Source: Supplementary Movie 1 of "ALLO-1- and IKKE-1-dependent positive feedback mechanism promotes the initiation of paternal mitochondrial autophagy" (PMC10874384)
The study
The authors ask how autophagy of sperm-derived organelles is started in C. elegans zygotes, using tagged proteins and mutants.

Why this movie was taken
It is the basic time course in living, levamisole-immobilised adult hermaphrodites. Title cards introduce clips, each with a different GFP fusion (green): LGG-1 (Atg8/LC3 homologue, autophagosome marker), ALLO-1a and ALLO-1b (isoforms of an autophagy adaptor, each in an allo-1 mutant), IKKE-1 (TBK1/IKKε-family kinase) and EPG-7 (FIP200 homologue). LGG-1 is first and EPG-7 last; the order between is assumed from the figure. Magenta is HSP-6-mCherry, marking sperm-derived mitochondria. In the EPG-7 clip, the merge is left and GFP alone right. Frames are confocal maximum projections every 15 s (20 s for LGG-1), played at 10 frames per second. In the matching figure, 0 s is sperm–oocyte contact; gut granules outside the egg also appear there. Scale bar 10 µm.

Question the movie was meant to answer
Does each GFP-tagged protein associate with paternal mitochondria or other structures in the zygote, when, and how does its signal change over time?

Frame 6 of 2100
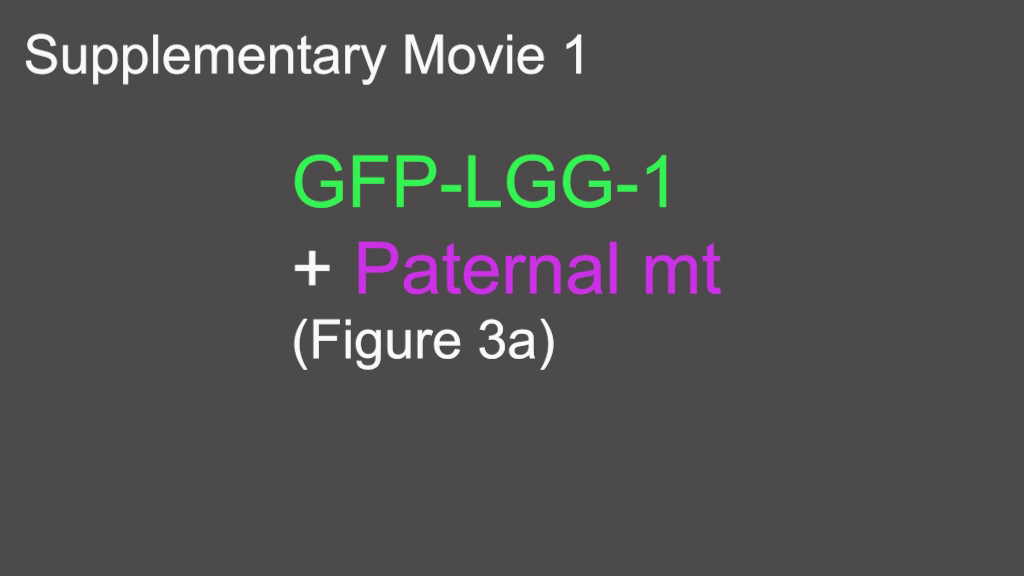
The system is the newly fertilised C. elegans egg, which must destroy the mitochondria that arrive inside the sperm while keeping its own. From other work, the oocyte is fertilised as it enters the spermatheca, and the sperm delivers a compact cluster of mitochondria along with its chromatin, centrioles and membranous organelles. While the maternal chromosomes finish meiosis, the egg's autophagy machinery surrounds the sperm organelles. The adaptor ALLO-1 marks the cargo and can bind LGG-1, the kinase IKKE-1 phosphorylates ALLO-1, and EPG-7, as a FIP200 homologue, probably helps bring in the factors that build the membrane. LGG-1 becomes lipid-linked to the growing autophagosome, so bright GFP-LGG-1 spots or rings would report membrane forming, whereas diffuse signal would be mostly unconjugated protein. Lysosomes later digest the contents, so paternal mitochondria are normally gone by early embryogenesis.

Because HSP-6-mCherry marks only the sperm-derived mitochondria here, the experiment can ask when each GFP-tagged protein reaches them, and whether it also goes to other structures.

No cell is visible yet: this frame is the title card for the GFP-LGG-1 clip, so it says nothing about whether sperm contact or autophagy has begun.

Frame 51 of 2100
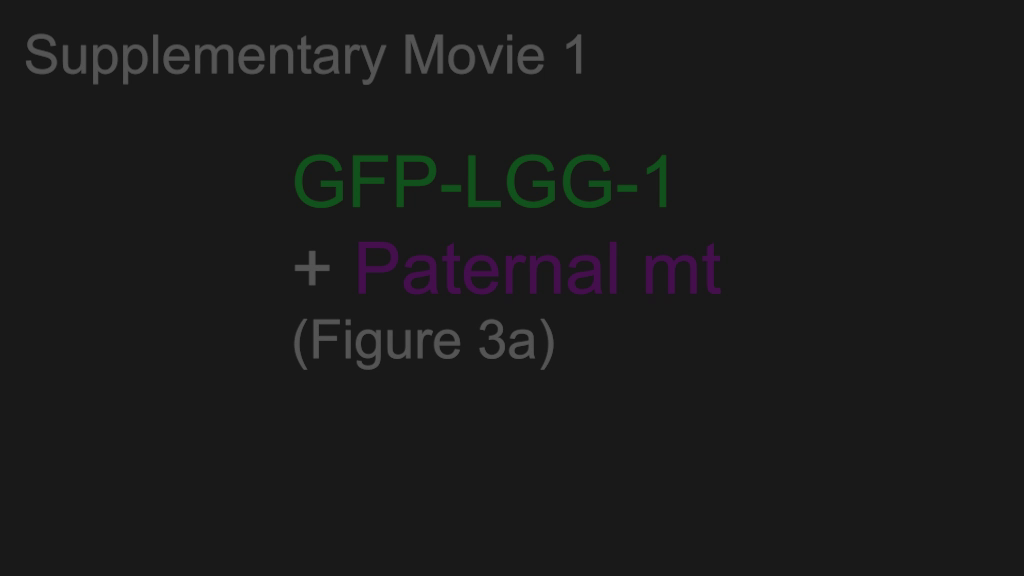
The zygote has still not come into view: the GFP-LGG-1 title card is only fading out, so its dimming says nothing about LGG-1 or the paternal mitochondria, and no biological time can be assigned to this interval.

When the egg appears, the useful test will be the order of events. If LGG-1 is recruited only after the sperm's contents enter, GFP-LGG-1 should start out diffuse in the oocyte cytoplasm and then concentrate around the HSP-6-mCherry cluster after a delay, which would be the time the egg needs to recognise the cargo and begin building membrane. LGG-1 spots away from that cluster would need another explanation, such as autophagosomes on the sperm's membranous organelles, which carry no HSP-6 label, or maternal autophagy unrelated to the sperm. Bright granules outside the egg would probably be gut granules.

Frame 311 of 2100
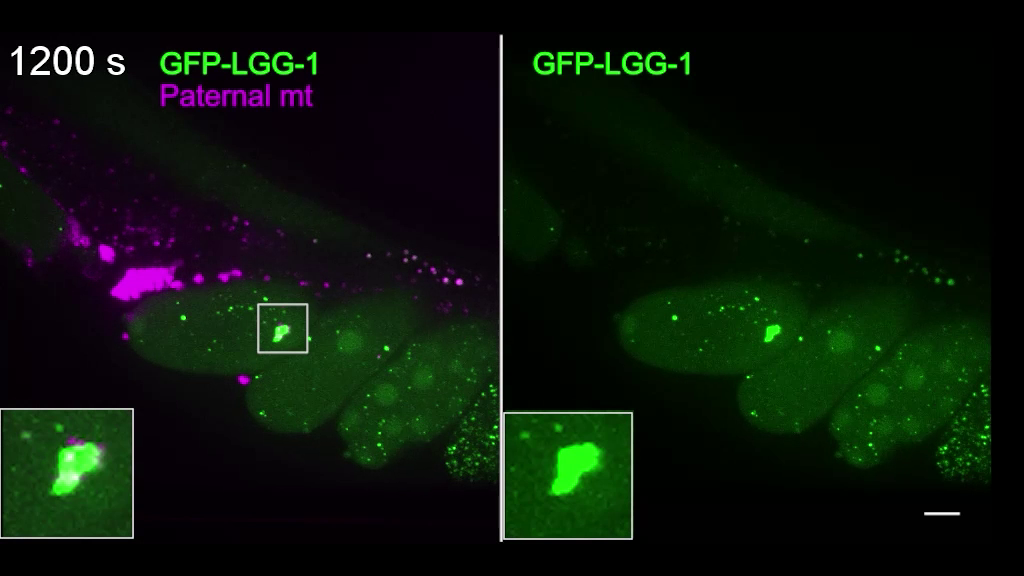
The zygote builds autophagic membrane on the paternal mitochondria step by step, starting a few minutes after they enter. The oocyte met the packed sperm in the spermatheca at 0 s, and by about 140 s one small HSP-6 cluster stood alone inside it, near its leading end, where the sperm probably entered. LGG-1 was not concentrated there at 260 s, but two tiny spots touched the cluster at 320 s, several larger ones did by 460–540 s, and a dense mass covered most of it by 740 s. This agrees with small LGG-1 puncta reported 5–12 min after contact, which then enclose the cargo (PMC13276154), and fits lipid-linked LGG-1 on several autophagosomes packed together, though a projection cannot show that they have closed.

The mass faded and returned several times before 1200 s, most clearly at 820, 900 and 1100 s. HSP-6 dimmed with it, so the cargo probably moved out of the imaged depth and back.

The oocyte already held scattered puncta before sperm contact, probably maternal autophagy. Some puncta near the cluster could be on membranous organelles, which are unlabelled here. The older egg ahead already carried LGG-1 patches against HSP-6, and these dwindled to a few spots.

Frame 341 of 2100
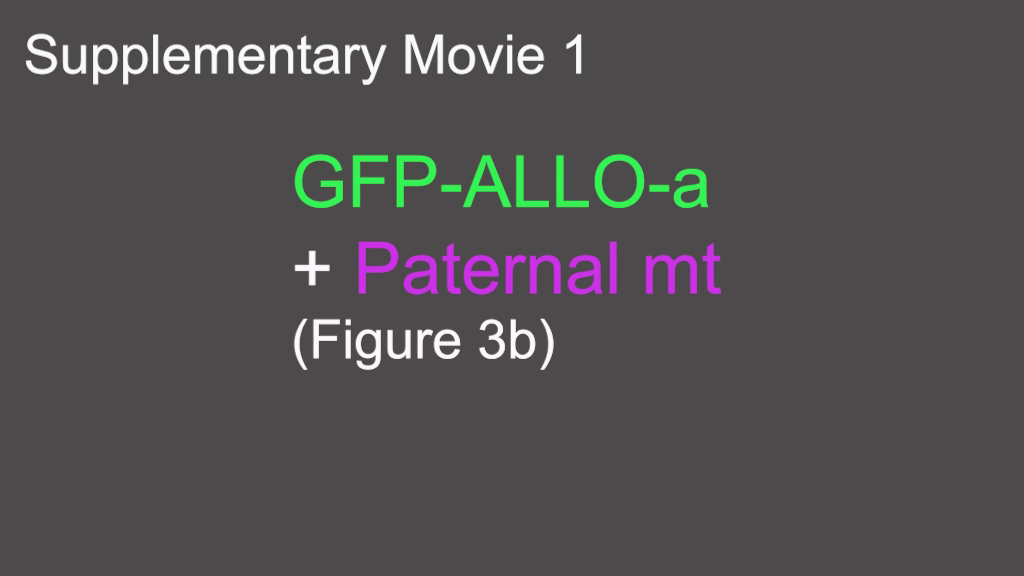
The zygote did nothing new that we can see: the LGG-1 clip held on its 1200 s image and then ended, so the fate of the mitochondria under the LGG-1 mass was not followed, and HSP-6 was still present there. The next older embryo in that last image keeps only one or two small HSP-6 spots beside bright LGG-1, less than the zygote's cluster, which fits later dispersal or removal.

The next clip turns to the adaptor, with a title card reading "ALLO-a", presumably ALLO-1a. Because the fusion is expressed in an allo-1 mutant, untagged functional adaptor should not compete with it for cargo. If ALLO-1a marks paternal mitochondria for autophagy, it should reach the HSP-6 cluster before LGG-1 is dense there. If it instead gathers on HSP-6-negative spots near the sperm's entry site, it may be recognising membranous organelles.

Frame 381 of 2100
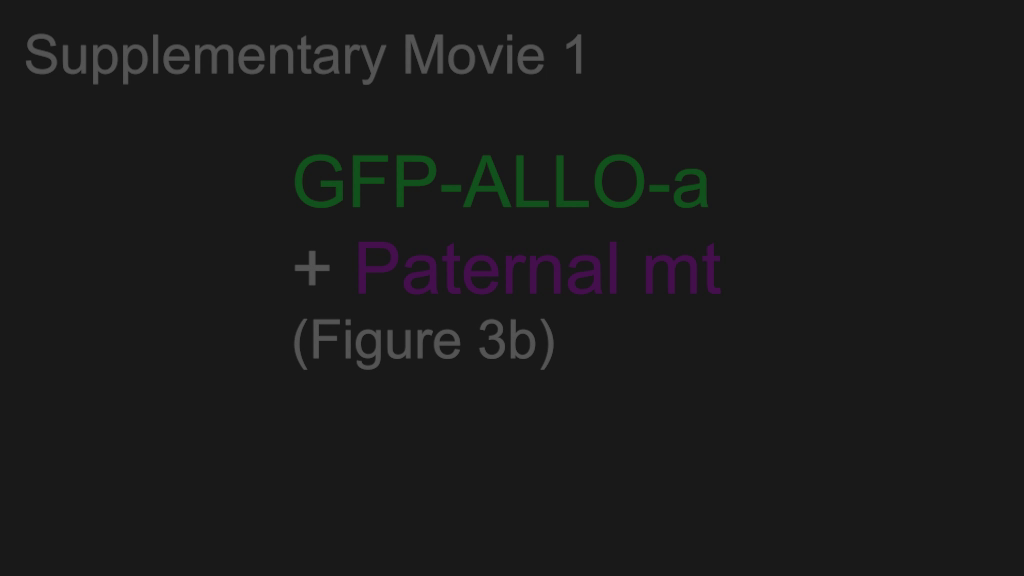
No zygote is in view yet: the ALLO-1a title card is only fading out, so this interval says nothing about the adaptor or its cargo.

The LGG-1 clip showed when membrane marker builds up, not when the egg first recognises the sperm's contents, which could be earlier. The ALLO-1a clip can help separate these steps. ALLO-1a on the HSP-6 cluster well before 320 s, when the first tiny LGG-1 spots appeared, would suggest that the cargo is marked early and that the wait lies in later steps, such as kinase action or membrane assembly. Arrival only around or after 320 s would suggest that adaptor recruitment itself sets the pace. Because the clips show different zygotes, and this one relies on a transgene in an allo-1 mutant, small timing differences would mean little.

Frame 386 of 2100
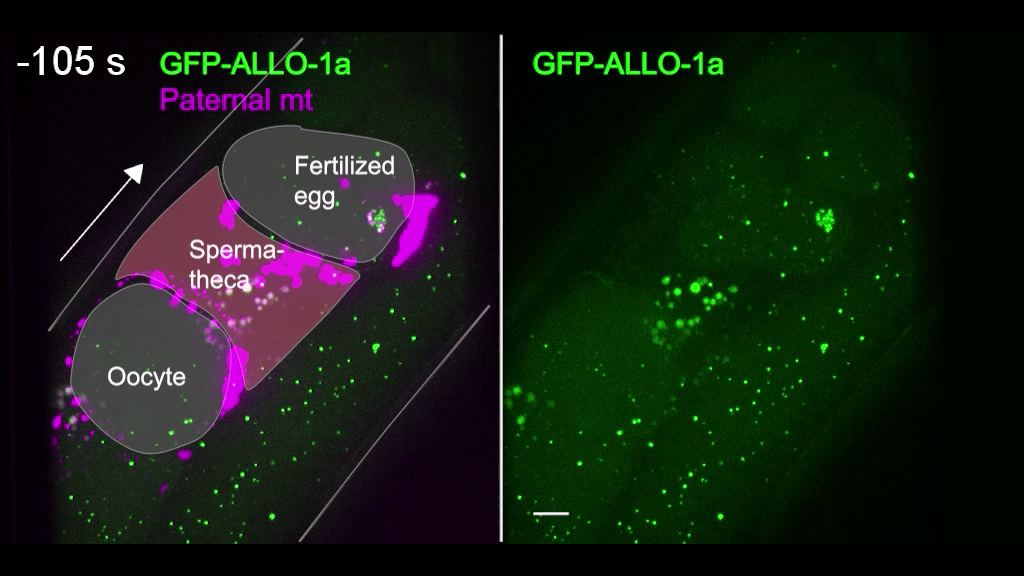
The next oocyte is waiting beside the sperm-filled spermatheca at -105 s, while the older fertilised egg ahead of it has already marked its sperm cargo. In that egg, many small ALLO-1a spots form a compact cluster with HSP-6 mitochondria, so the adaptor gathers where the sperm's contents lie. Some ALLO-1a in the cluster lacks obvious HSP-6, which could mean membranous organelles or mitochondria with dim label. That egg's age is unknown, so it cannot yet tell us how early ALLO-1a arrives.

The waiting oocyte holds ALLO-1a mostly as diffuse signal with a few puncta, a supply ready before sperm contact. The dense sperm outside the eggs show little ALLO-1a, probably because the egg makes the adaptor and it meets the mitochondria only after entry. Larger granules bright in both channels near the spermatheca are probably autofluorescent gut granules, whereas the scattered ALLO-1a puncta elsewhere need no paternal mitochondria.

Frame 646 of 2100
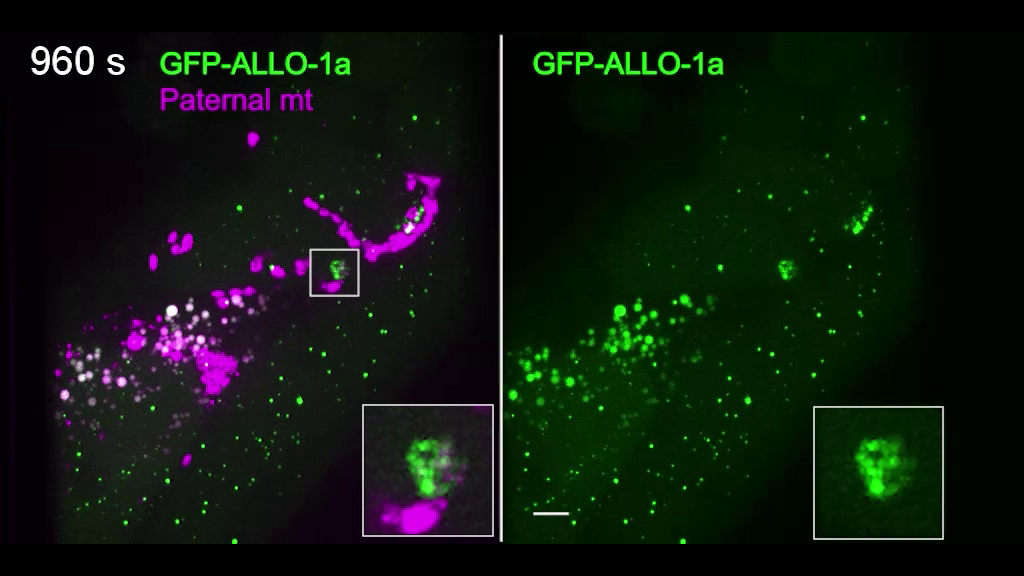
The zygote gathers ALLO-1a at the sperm's contents almost at once, before the first LGG-1 spots in the other zygote. Sperm contact occurred at 0 s, and by 30 s faint ALLO-1a already overlapped the compact HSP-6 cluster. Bleed-through is unlikely, because the brighter sperm outside show little ALLO-1a. By 240–300 s the adaptor formed a bright circle of distinct puncta around and between the mitochondria, and it held about that strength, with a dip near 330–480 s, until roughly 840 s. The first tiny LGG-1 spots appeared at 320 s in another zygote and the dense mass at 740 s, so the wait probably lies after cargo marking, in kinase action or membrane assembly.

Much of the ALLO-1a sits beside HSP-6 rather than on it, and these outlying puncta become brighter than those on the mitochondria. They may be membranous organelles, which are known to cluster with the mitochondria right after fertilization (PMC3937010), or local patches on mitochondrial surfaces; the projection cannot decide.

HSP-6 within the cluster weakened steadily through 960 s, and ALLO-1a dimmed after about 840 s. Bleaching or a change in depth could explain the weaker HSP-6, so it does not show digestion.

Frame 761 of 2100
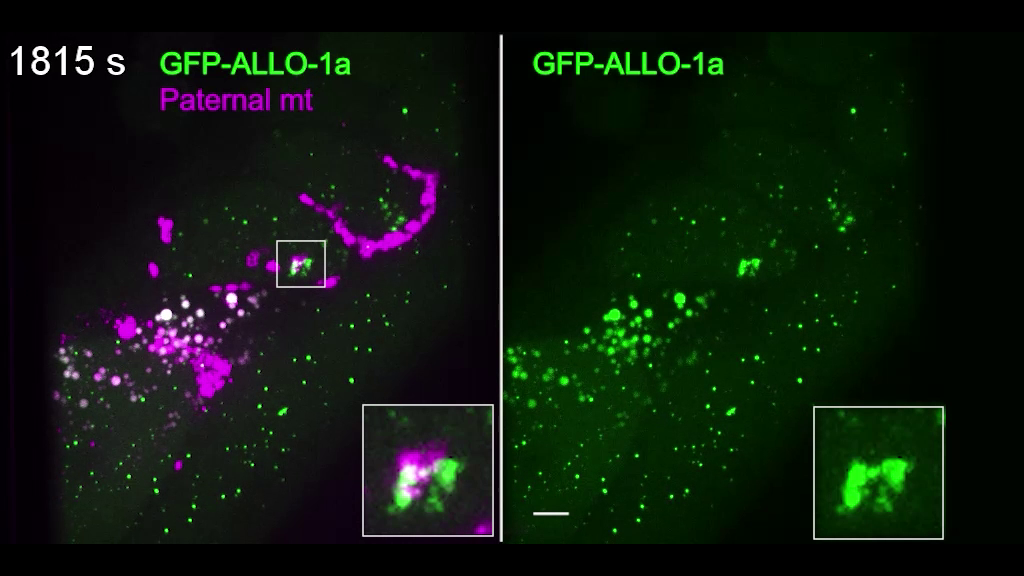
The zygote keeps ALLO-1a on its sperm-derived cluster to about 20 minutes after contact, then begins to show the adaptor on small spots spread through its cytoplasm. The cluster dimmed and loosened into a faint ring by 1260 s, partly recovered at 1380 s and was hardly detectable at 1530 s. Over the same period, ALLO-1a puncta scattered through the egg rose from about 10 at 1200 s to about 40 at 1600 s, while those outside the egg did not change in number. These spots show little obvious HSP-6, so they are probably membranous organelles or mitochondria with dim label leaving the cluster, although cargo drifting into a new focal depth could also reveal them.

From 1620 to 1815 s ALLO-1a was bright again as a few coarse patches, about 10 µm from the cluster's 960 s position. The strong HSP-6 overlapping it need not be its cargo: it lies where a separate HSP-6 body, probably a sperm outside the egg, already sat beside the cluster.

In the older egg, the ALLO-1a cluster gradually broke into scattered, dimmer spots with little obvious HSP-6. Dispersal with cytoplasmic flows fits both eggs, though loss of adaptor or cargo could contribute.

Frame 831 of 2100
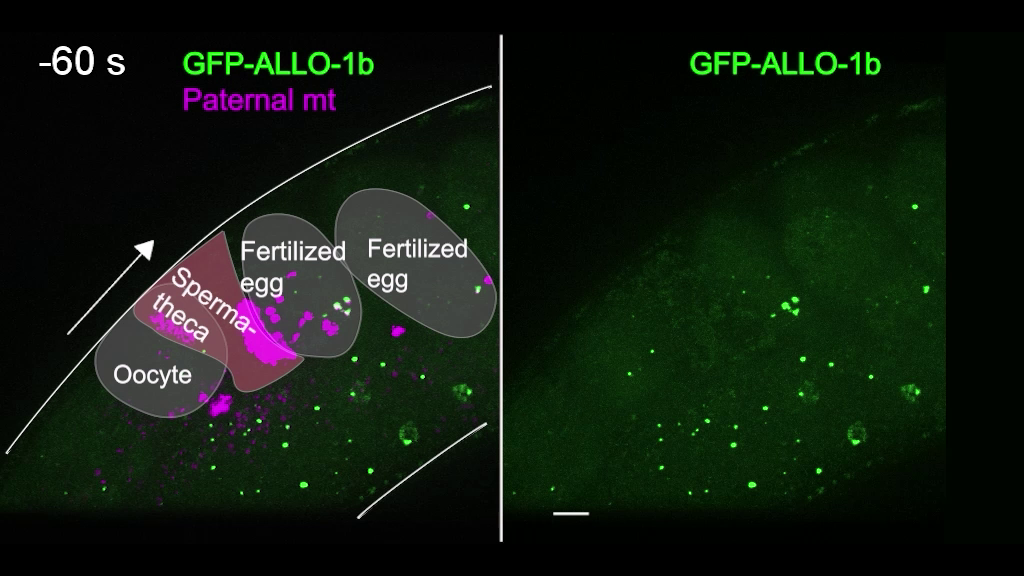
In an allo-1 mutant, ALLO-1b apparently can also reach sperm mitochondria without ALLO-1a. The previous clip simply held at 1815 s, adding nothing about the fate of its cargo. This new animal is at -60 s, with its oocyte's leading edge already overlapping the spermatheca in projection. In the nearest fertilized egg, ALLO-1b forms a few coarse patches closely overlapping HSP-6 on the side away from the spermatheca. In the first view of ALLO-1a, an older egg instead carried many small spots, some without obvious HSP-6. ALLO-1b may therefore prefer mitochondria more strictly, but expression level, focus and the eggs' unknown ages could also explain this.

Larger HSP-6 bodies nearby lack ALLO-1b and are probably sperm outside the egg, projected over it. The waiting oocyte shows weak diffuse ALLO-1b and few clear puncta. How soon its ALLO-1b gathers after contact will test whether this isoform also acts before LGG-1 builds up.

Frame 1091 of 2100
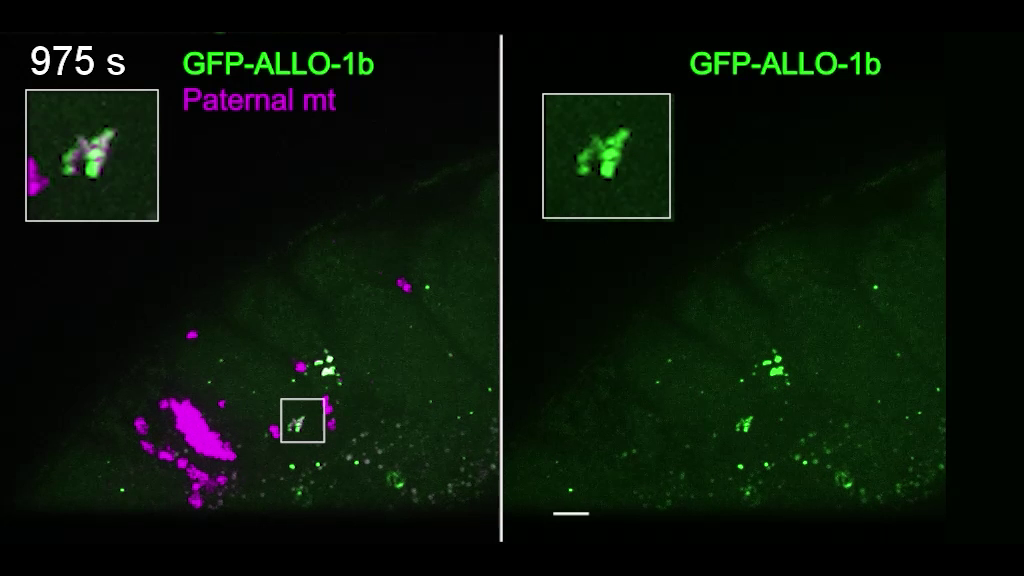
Without ALLO-1a, ALLO-1b also reaches the sperm's contents early, so either isoform can apparently mark cargo before LGG-1 becomes dense. At sperm contact the zygote shows no local ALLO-1b concentration; by 30 s a very faint patch appears, although overlapping spermathecal sperm hide which HSP-6 belongs to the entered sperm. The patch brightens through about 225 s and then holds, and by 345 s the zygote has moved past the spermatheca with bright ALLO-1b patches interspersed with and partly overlapping its compact HSP-6 cluster. Recruitment therefore reaches a first level within four minutes, but it is not complete: from about 855 s the patches are coarser and roughly half as bright again as that level.

Between 645 and 765 s the zygote's ALLO-1b fades and its HSP-6 dims with it, and the older egg's cluster also shrinks to one main spot before showing several again. A shared change in imaged depth is therefore more likely than release and rebinding.

Many ALLO-1b patches lie beside HSP-6, which weakens my suggestion that this isoform prefers mitochondria more strictly. HSP-6 remains in both clusters, so marking has not yet led to visible removal.

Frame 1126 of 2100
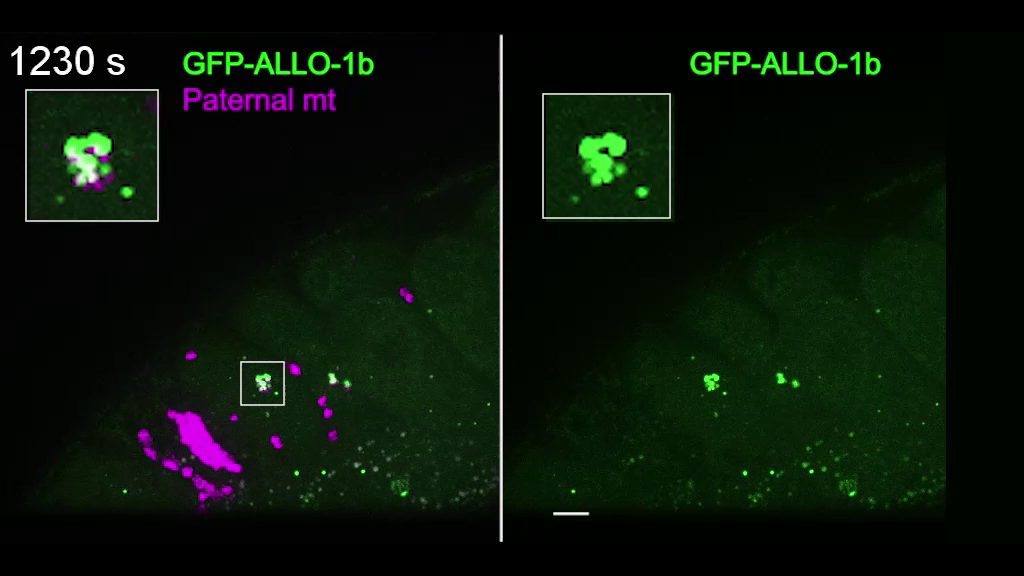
The zygote keeps building ALLO-1b on its sperm cargo while carrying that cargo as one unit. Between 975 and 1230 s the patches become brighter, rounder and more tightly packed around HSP-6 that remains visible between them and at their edge. This probably means more adaptor per organelle, perhaps through self-assembly, at a time when LGG-1 was already dense in the first zygote; ALLO-1b therefore seems to stay on as membrane builds. A rise in the cluster toward the imaged focus could add to the brightening, but the older egg's cluster shrinks to fewer spots meanwhile, so a shared focus change does not explain both.

The cluster travels steadily about 15 µm, ending closer to the spermatheca, while nearby sperm outside the eggs shift much less and mostly in other directions. Cytoplasmic streaming or rotation of the egg could carry it. Its cohesion suggests that the sperm organelles are still held together, whereas one small ALLO-1b spot beside it lacks obvious HSP-6.

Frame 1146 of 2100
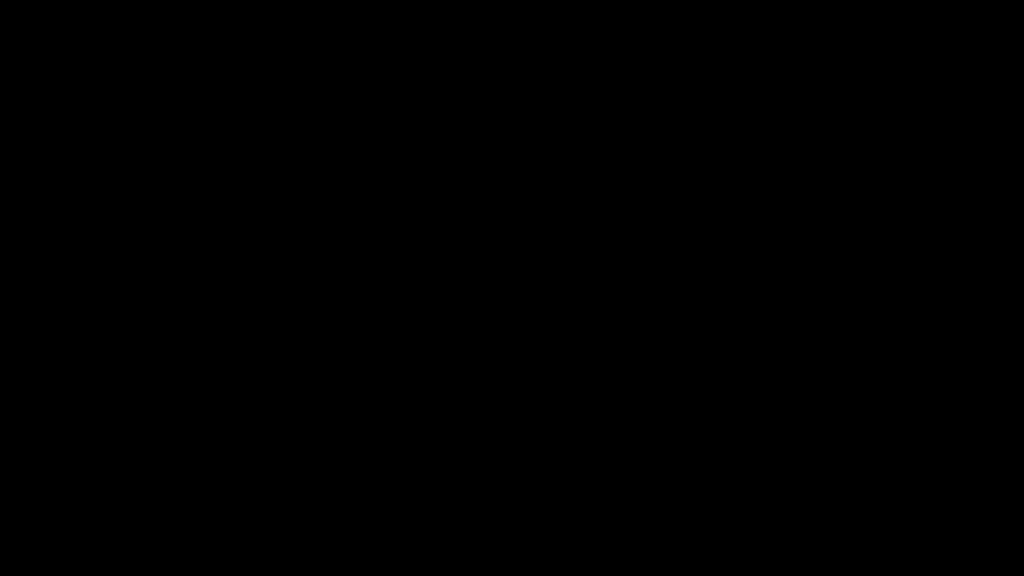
The ALLO-1b zygote did nothing further that we can see: its clip held at 1230 s and then went to black, so the loss of signal is not loss of adaptor or digestion of cargo. The last view still has ALLO-1b packed against HSP-6-positive mitochondria, leaving their fate open. LGG-1 was not imaged in this zygote, so the idea that ALLO-1b stays on as membrane builds rests only on timing from another animal.

If IKKE-1 comes next, as assumed, its arrival can narrow down the wait between early ALLO-1 marking and dense LGG-1. IKKE-1 on the cluster within the first few minutes would suggest that the adaptor brings the kinase in quickly and that the slow part is phosphorylation or membrane assembly. Arrival only around or after 320 s, when the first LGG-1 spots appeared, would make kinase recruitment itself a candidate for the slow step. Presence alone would not show that the kinase is active.

